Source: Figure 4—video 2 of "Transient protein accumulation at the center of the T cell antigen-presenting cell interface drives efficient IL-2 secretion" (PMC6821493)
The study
The authors film live primary mouse T cells (5C.C7 T cell receptor) meeting antigen-presenting cells (CH27 B cell lymphoma line loaded with 10 µM MCC peptide). They fuse signalling adaptor proteins to extra protein-interaction domains and ask how this affects where the adaptors go and how the T cell responds.

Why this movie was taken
It is a representative example for one fusion, LAT Vav-GFP: the adaptor LAT joined to the SH3SH2SH3 domains of Vav1 and to GFP. The costimulatory ligands CD80 and CD86 are blocked with antibodies (10 µg/ml each). Top: differential interference contrast (DIC) image. Bottom: matching top-down maximum projection of the 3D GFP fluorescence, in rainbow-like false colour, rising from blue to red. Only the T cell carries the GFP fusion; the CH27 cells do not. Spinning disk confocal, one time point every 20 s, played at two time points per second, so file frames repeat. No clock or scale bar is visible in the frames supplied.

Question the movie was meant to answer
How is LAT Vav-GFP distributed in the T cell before, during and after contact with an antigen-presenting cell when costimulation is blocked?

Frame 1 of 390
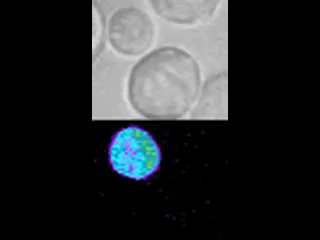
The T cell is still unengaged: it is the small, round cell beside the larger CH27 cell, separated by a narrow gap with no flattened interface. When a T cell's receptors recognise MCC peptide on MHC class II, Lck and ZAP-70 become active and phosphorylate LAT, a membrane-anchored adaptor found at the plasma membrane and on internal vesicles. Phosphorylated LAT then gathers Grb2, Gads–SLP-76 and PLCγ1, which feed calcium, Ras and actin responses. CD28 binding to CD80 and CD86 normally reinforces this signalling and the actin remodelling that organises the synapse; here the antibodies block that input. Fusing Vav1's SH3SH2SH3 module to LAT adds binding sites for phosphotyrosine and proline-rich partners, so the experiment probes whether those extra interactions can bring LAT together at the interface when costimulation is weak.

For now, LAT Vav-GFP is spread over the whole cell, with only a modestly richer, patchy crescent on one side and a dimmer patch within. That side only partly faces the CH27 cell, so the crescent probably reflects pre-existing membrane or vesicle distribution rather than receptor-driven recruitment, although an early touch above or below the DIC plane cannot be excluded. Because the projection collapses depth, surface and internal LAT cannot be separated here.

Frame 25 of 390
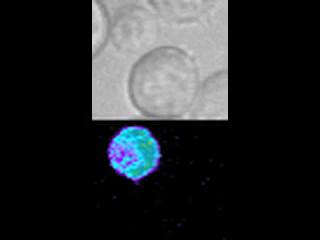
The T cell is still scanning rather than signalling through a visible synapse. Over what is probably one 20 s step, LAT Vav-GFP shifts within the cell without building up at a border with a CH27 cell. The richer crescent becomes broader and smoother on the same side, with no gain in peak signal, while the dimmer patch enlarges on the opposite side. The dim patch probably lies over the nucleus, from which membrane-anchored LAT is excluded, so a slight roll of the cell or movement of LAT-bearing vesicles could explain the change.

The outline also gains two tiny projections, one at the edge nearest the large CH27 cell and one on the richer side. They may be actin-supported microvilli of the kind T cells use to probe for peptide–MHC, but they are near the resolution limit. The T cell now looks faint in DIC; a neighbouring CH27 cell blurs too, so a focus shift is likely, and early contact cannot be judged.

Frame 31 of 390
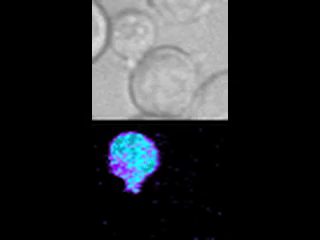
The T cell has begun reaching for the CH27 cell. Within what is probably one 20 s step, it pushes out a blunt, stalk-like protrusion, roughly a quarter of its body width long, from the site of the tiny projection seen earlier on that side, which now looks like a real precursor. In DIC the protrusion's tip, a refractile knob, lies against the CH27 flank, and the T cell body has closed much of the gap. Such fast, local extension is probably driven by actin polymerisation, as in other T cells probing for peptide–MHC, though the frames cannot show whether receptors have already been triggered.

LAT Vav-GFP fills the protrusion but reaches only body-like levels there, with no bright cap at the tip. The former rich crescent has dispersed into scattered patches, and the dim region has shrunk toward the protrusion's base. LAT is therefore probably being carried in with membrane and cell contents; a broad, flattened synapse has not yet formed.

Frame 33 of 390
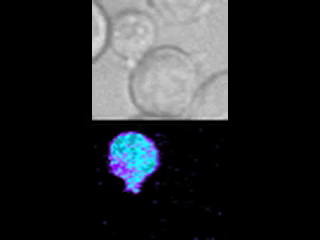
The T cell shows no new behaviour here: its protrusion against the CH27 cell, its body outline and the pattern of LAT Vav-GFP are all unchanged. These frames almost certainly repeat a single 20 s time point, so the stillness does not show that the protrusion has stabilised or that signalling has paused.

The same time point does show that LAT has not yet polarised. The slightly richer LAT patches are split between the pole facing away from the CH27 cell and a small spot on the side of the body nearest it, while the protrusion holds only body-like levels. If receptor triggering has begun at the tip, it has not yet gathered enough LAT to stand out in this projection.

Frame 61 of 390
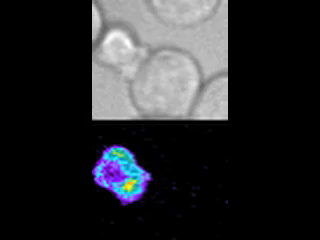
The T cell has turned its narrow probe into a broad contact and begun concentrating LAT toward it. In the first of two 20 s steps, the whole cell elongates and the stalk widens into a tapered front along the CH27 cell, with a short, intense LAT Vav-GFP band behind it. In the second, the rear draws in and the front spreads, with small lobes at both edges of the contact. Actin-driven spreading with rear contraction probably underlies this change, as in other T cells forming a synapse.

The band then grows into a larger focus of nearly twice the area but only slightly higher peak, well above any level before contact, suggesting that receptor triggering is now recruiting LAT despite the costimulation block. The focus sits behind a dimmer front margin, so LAT-bearing vesicles or a tilted interface seen in projection could contribute. On stimulatory coverslips, surface LAT clusters form within seconds and LAT vesicles arrive about 45–60 s later (PMC5964120), so vesicles need not explain so early a focus. Polarisation is incomplete: a weaker patch remains at the rear pole, and the dim, probably nuclear, region lies away from the contact.

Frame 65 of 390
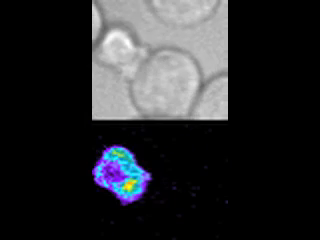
The T cell shows no further change in its contact with the CH27 cell, its two edge lobes or its LAT Vav-GFP pattern. These frames repeat one 20 s time point, so they cannot tell us whether the contact or the LAT focus is stable.

This time point does show that LAT is gathered centrally rather than evenly along the young interface. The focus lies behind the middle of the contact and covers only part of its width, while the lobes at both edges hold low to intermediate levels. LAT has therefore not formed an even layer across the interface. A central focus can be a signalling complex at the synapse centre, which in other T cells is distinguished from LAT in a T cell invagination reaching micrometres into the cell (PMC7921939). The setback behind the front margin, about a third of a cell diameter, could reflect such an invagination, a vesicle pool or a tilted interface, and this projection cannot decide between them.

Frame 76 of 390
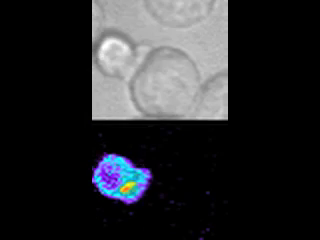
The T cell is consolidating its contact with the CH27 cell and becoming more clearly polarised. In one 20 s step, its body rounds up as the extended pole away from the focus draws in. The two edge lobes, meanwhile, merge into a broader, straighter front fitted along the CH27 flank. Actomyosin contraction of the body together with actin-driven spreading at the front would produce this shape.

LAT Vav-GFP loses the patch at the retracting pole and now has a single dominant focus, slightly brighter and more elongated. The peak still lies behind a low-signal front margin, beside the dim, probably nuclear, region. That margin partly overlaps the CH27 outline, however, so the focus is only about a tenth of a T cell diameter from the visible CH27 edge. Its position therefore does not favour vesicles over synaptic membrane: a tilted interface, a membrane invagination or LAT-bearing vesicles near the centrosome could all look like this. Intermediate LAT levels extend into the front, but no band spans the whole interface yet.

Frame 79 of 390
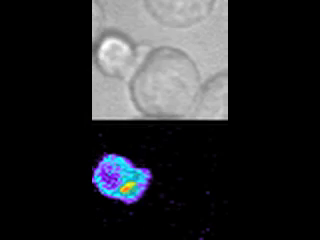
The T cell shows no new behaviour: its contact with the CH27 cell, its rounded body and its LAT Vav-GFP pattern are all unchanged. These frames almost certainly repeat one 20 s time point, so they do not show whether the contact or the LAT focus is stable.

Within this time point, the LAT focus is graded. Its peak lies deepest, next to the dim, probably nuclear, region, and a weaker arm reaches obliquely toward the middle of the contact. LAT-bearing vesicles clustered near the centrosome, with some spread toward the synapse, could produce this shape, but so could an interface that slopes in depth. In DIC, the front between the refractile cell body and the CH27 flank looks pale and smooth, so it may be a thin, actin-rich, organelle-poor zone. That would fit its low LAT signal, though actin is not labelled here.

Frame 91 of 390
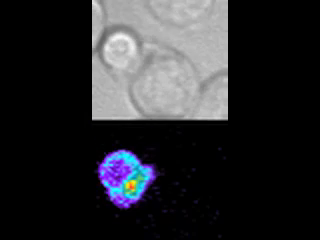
The T cell is spreading further over the CH27 cell and separating more clearly into a round body and a flattened front. Over what is probably one 20 s step, the front lengthens by roughly a quarter. Most of the gain is at the lobe nearest the LAT focus, and a notch now marks the lobe off from the body. Local actin polymerisation at the contact edge, with cortical tension rounding the body, would explain this shape.

LAT Vav-GFP becomes more polarised. Its focus is more compact with a slightly higher peak, while the dim, probably nuclear, region now fills most of the far side. Because the front has grown past it, the focus lies nearer the middle of the contact than its end. The peak still touches the nuclear edge, which fits vesicles around a centrosome. However, an intermediate-level strip now runs from it toward the other lobe, roughly parallel to the interface, so some membrane recruitment may be starting. The newly spread edges remain LAT-poor.

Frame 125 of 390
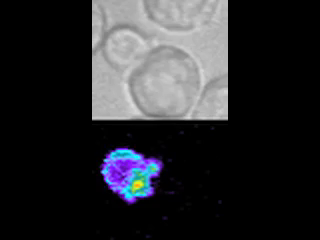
The T cell is remodelling its contact while LAT spreads from one tight focus. In the first of two 20 s steps, the body broadens and the notch behind the front fills in, while the focus moves onto the CH27 border. In the second, the body rounds up again. The contact edge farther from the focus becomes a distinct knob with its own small LAT spot, and an indentation separates it from the rest of the front. Uneven actin growth and retraction could carve these lobes.

The main LAT focus has a slightly lower peak within a wider patch of intermediate signal, consistent with LAT spreading along membrane or vesicles dispersing. Comparing the two panels, about a quarter of the T cell's projection now overlaps the CH27 outline, and the focus lies at the cell border. The interface therefore probably slopes in depth or interdigitates with the CH27 cell, as deep early undulations do in electron microscopy of this T cell–CH27 pairing (PMC4523204). LAT at synaptic membrane could then appear set back from the front edge, although vesicles are not excluded. A separate LAT band persists at the body's side margin, so recruitment is still incomplete.

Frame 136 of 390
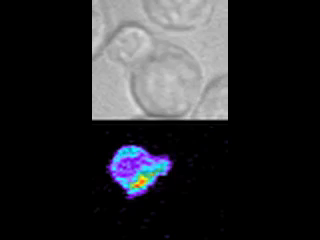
The T cell is sliding along the CH27 cell toward its shoulder and reorganising LAT into a band along the interface. In one 20 s step, its body shifts sideways around its partner by roughly 10° while the distance between the two cells hardly changes. The indentation in the front fills in, and the former knob becomes a tapered lobe over the CH27 shoulder. Actin-driven spreading at that edge, with contraction drawing the body after it, probably explains this.

The compact LAT Vav-GFP focus stretches to nearly twice its length as an oblique band with two adjoining peaks, slightly brighter than before, and a weaker arm joins it to the lobe's former LAT spot. The band lies at the cell border and runs parallel to it, which supports growing recruitment to synaptic membrane, probably as receptor signalling phosphorylates LAT and the added Vav1 domains supply further binding. Vesicles beneath the interface could still contribute.

The brightest LAT lies a little off the middle of the contact, away from the advancing lobe, and a weaker patch persists at the rear pole, so recruitment is still incomplete.

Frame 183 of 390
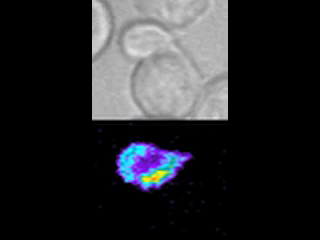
The T cell keeps LAT concentrated at the synapse while remodelling the contact around it. Over what are probably three 20 s steps, it first flattens against the CH27 cell, drawing both contact edges into points. It then rounds up and pulls one point in, and finally elongates over the CH27 shoulder, extending a thin, LAT-poor tip at the opposite edge. Actin growth at one edge with contraction at the other would explain this lopsided spreading.

The LAT Vav-GFP band lengthens along the interface, compacts into its strongest focus as the cell rounds, then stretches again with a slightly lower peak. It follows the cell border throughout, favouring sustained recruitment to synaptic membrane, though vesicles beneath it remain possible. The band therefore persists despite the costimulation block, but whether the Vav1 domains hold it there needs comparison with unmodified LAT.

The rear patch strengthens before broadening into a crescent, so much LAT remains outside the synapse.

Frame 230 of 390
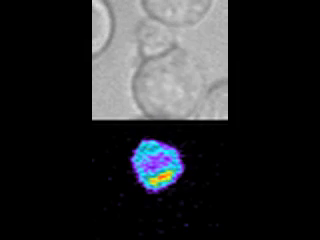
The T cell has moved squarely onto the CH27 cell while keeping LAT at the synapse. Over three 20 s steps, it first withdraws the thin tip and rounds up, then draws in its overhanging side. The body becomes narrower and taller over an interface about as wide as itself, now sharp in DIC. Actomyosin contraction with sustained adhesion probably explains this.

The LAT Vav-GFP band first splits into two peaks, compacts toward one end with a stronger peak, then extends along the middle of the contact, parallel to the border. It has kept pace with repeated changes in cell shape, further favouring membrane recruitment over a passive vesicle cluster. The lower-signal margin beyond it overlaps the CH27 outline, fitting a sloping interface.

The rear crescent spreads into a more even rim, so much LAT remains outside the synapse. The T cell's far pole nearly touches a second CH27 cell, but LAT shows no comparable focus there.

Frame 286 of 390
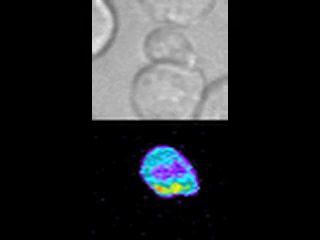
The T cell is redistributing LAT across its synapse while shifting further around and over the CH27 cell. Over four 20 s steps, it extends a refractile, pointed edge, broadens its front, rounds both edges in, then pushes out the same corner again. Midway, nearly 40% of its projection overlaps the CH27 outline before it partly draws back. Cycles of actin growth and contraction probably drive this.

The LAT Vav-GFP band splits into a large focus near the advancing edge and a smaller one near the opposite edge. The smaller focus strengthens until the two are similar, then a bridge joins them, leaving the peak at the formerly weaker end. LAT now forms a long band along much of the interface with only a thin low-signal margin, which fits membrane recruitment. Because the front reaches well beyond the DIC border, the interface is probably tilted. The paired foci could then be separate LAT assemblies or opposite sides of a peripheral ring seen obliquely; vesicles may also contribute.

The peak is slightly lower than before and LAT persists at the rear pole, so LAT has spread within the synapse without clearly strengthening there.

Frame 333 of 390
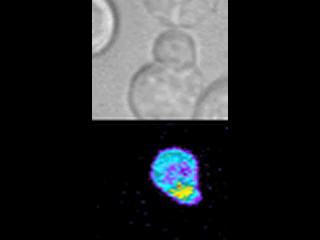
The T cell slides further around the CH27 cell and regathers LAT into one patch, so the long interface band was transient. Over three 20 s steps, its body first shifts about 15° around its partner and pushes a lobe down the CH27 flank. It then stops sliding and forms a small LAT-poor spike beside the lobe, and finally loses the spike as its body becomes narrower in DIC. Local actin growth followed by contraction would explain this.

The LAT Vav-GFP band first intensifies as a streak at the edge opposite the lobe. LAT then concentrates at the lobe's base and stays there, with a small peak reaching inward to the dim, probably nuclear, region. LAT could have flowed within the membrane or exchanged between sites. The LAT-rich area changes little while it shortens and thickens, which fits redistribution better than new recruitment. The inward extension makes a purely membrane-bound pool less certain: vesicles, an invagination or a tilted interface could contribute.

LAT thus remains polarised under costimulation block, without clear strengthening, and a substantial pool still lines the rest of the cell.

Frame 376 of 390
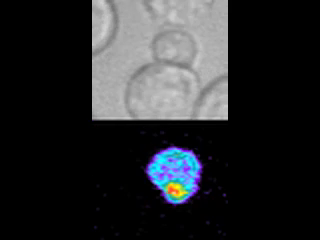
The T cell regathers LAT into its strongest focus so far while reshaping its front, so the synapse is still being remodelled late in the contact. Over three 20 s steps, it first extends a ragged, LAT-poor spike from the lobed edge. It then withdraws the spike and squares its front against the CH27 cell, and finally narrows that front into a blunt central lobe beneath a rounder body. Actin growth followed by contraction would explain this, while the body itself has stopped sliding around its partner.

LAT Vav-GFP first loses its small inward peak and flattens into a broad patch, then concentrates near mid-contact and shifts slightly away from the old lobe. In the last step the focus becomes both brighter and larger than at any earlier time point. Losing the inward peak weakens the case for a lasting vesicle pool. The focus lies at the DIC border and the lobe reaches beyond it over the CH27 outline, so the T cell probably extends over, under or into its partner.

LAT polarisation thus outlasts the shape changes and strengthens late despite blocked costimulation, though most LAT signal remains across the body, including a weak rear patch.

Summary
T cell receptors that recognise MCC peptide–MHC trigger LAT phosphorylation. LAT then scaffolds calcium, Ras and actin signalling, which CD28 normally reinforces. The file holds 26 time points, each repeated for 15 frames, so it covers 500 s at 20 s per time point.

The T cell starts unengaged, with LAT Vav-GFP spread over it (0 s, frame 1). It touches the CH27 cell with a protrusion at 40 s (frame 31). A LAT focus first appears at 60 s (frame 46), and by 80 s the contact is broad (frame 61). The T cell then rounds its body and the focus intensifies (100–120 s, frames 76–91).

From 180 s LAT forms a band along the interface (frames 136–183). The T cell slides around its partner, roughly 80° between 100 and 440 s, from flank over the top (frames 76–333). The LAT band is at its longest near 380 s (frame 286) and regathers by 440 s. At 500 s it is the brightest and largest focus of the movie (frame 376). Cycles of actin growth and contraction probably drive the repeated spreading and withdrawal, but actin is unlabelled.

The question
Before contact, LAT Vav-GFP is cell-wide with only a modest crescent (frames 1–25), and the first protrusion is not enriched (frame 31). During contact, LAT is concentrated on the CH27 side despite costimulation block, mostly around the middle of the contact. It is a focus at first (frames 46–91), later a band that at times splits in two (frames 136–286), and finally a compact patch (frames 333–376). Bright LAT makes up at most roughly a fifth of the displayed signal. Signal in the rear half falls on engagement and partly recovers after about 300 s, which could reflect LAT redistribution or a change in cell height.

The movie answers this partly. Polarisation is clear and lasts more than 7 min, but the projection cannot separate synaptic membrane from nearby vesicles or a T cell invagination. The cells never separate, so "after" is seen only as later times in an ongoing contact. One cell without an unmodified-LAT control under the same block cannot show that the Vav1 domains cause the enrichment.

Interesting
1. The LAT focus lies well behind the T cell's front edge, yet within about a tenth of a cell diameter of the visible CH27 border from 80 s (frames 61–136). The front overlaps the CH27 outline, most at 340–360 s (frames 256–285). A tilted or interdigitated interface is therefore as likely as early vesicles; deep undulations are known for this cell pairing (PMC4523204). On coverslips, surface LAT clusters precede vesicles (PMC5964120). LAT in a deep invagination is another option, thought to terminate signalling (PMC7921939). Confidence in a choice is low. Side-view reconstructions with membrane and vesicle markers would test it.

2. Newly extended edges and spikes are LAT-poor while LAT stays nearby (frames 91, 183, 346). Edge growth may not need LAT enrichment at the edge itself, although thin structures also project less signal. Confidence is high for the pattern and low for the cause. A membrane dye for normalisation and an F-actin reporter would help.

3. The T cell keeps LAT polarised while reshaping its contact and sliding around the CH27 cell (frames 136–376). Weak CD28 input might permit LAT assembly without stabilising the synapse, but this is a guess. Under the same block, a LAT V3-GFP cell from this study changes its outline about as much per step (about 12%), and a LAT PLCδ PH-GFP cell changes less (about 8%). Shape change therefore varies between blocked cells. Comparing many cells with and without blocking antibodies, expressing either LAT or LAT Vav, would test it.

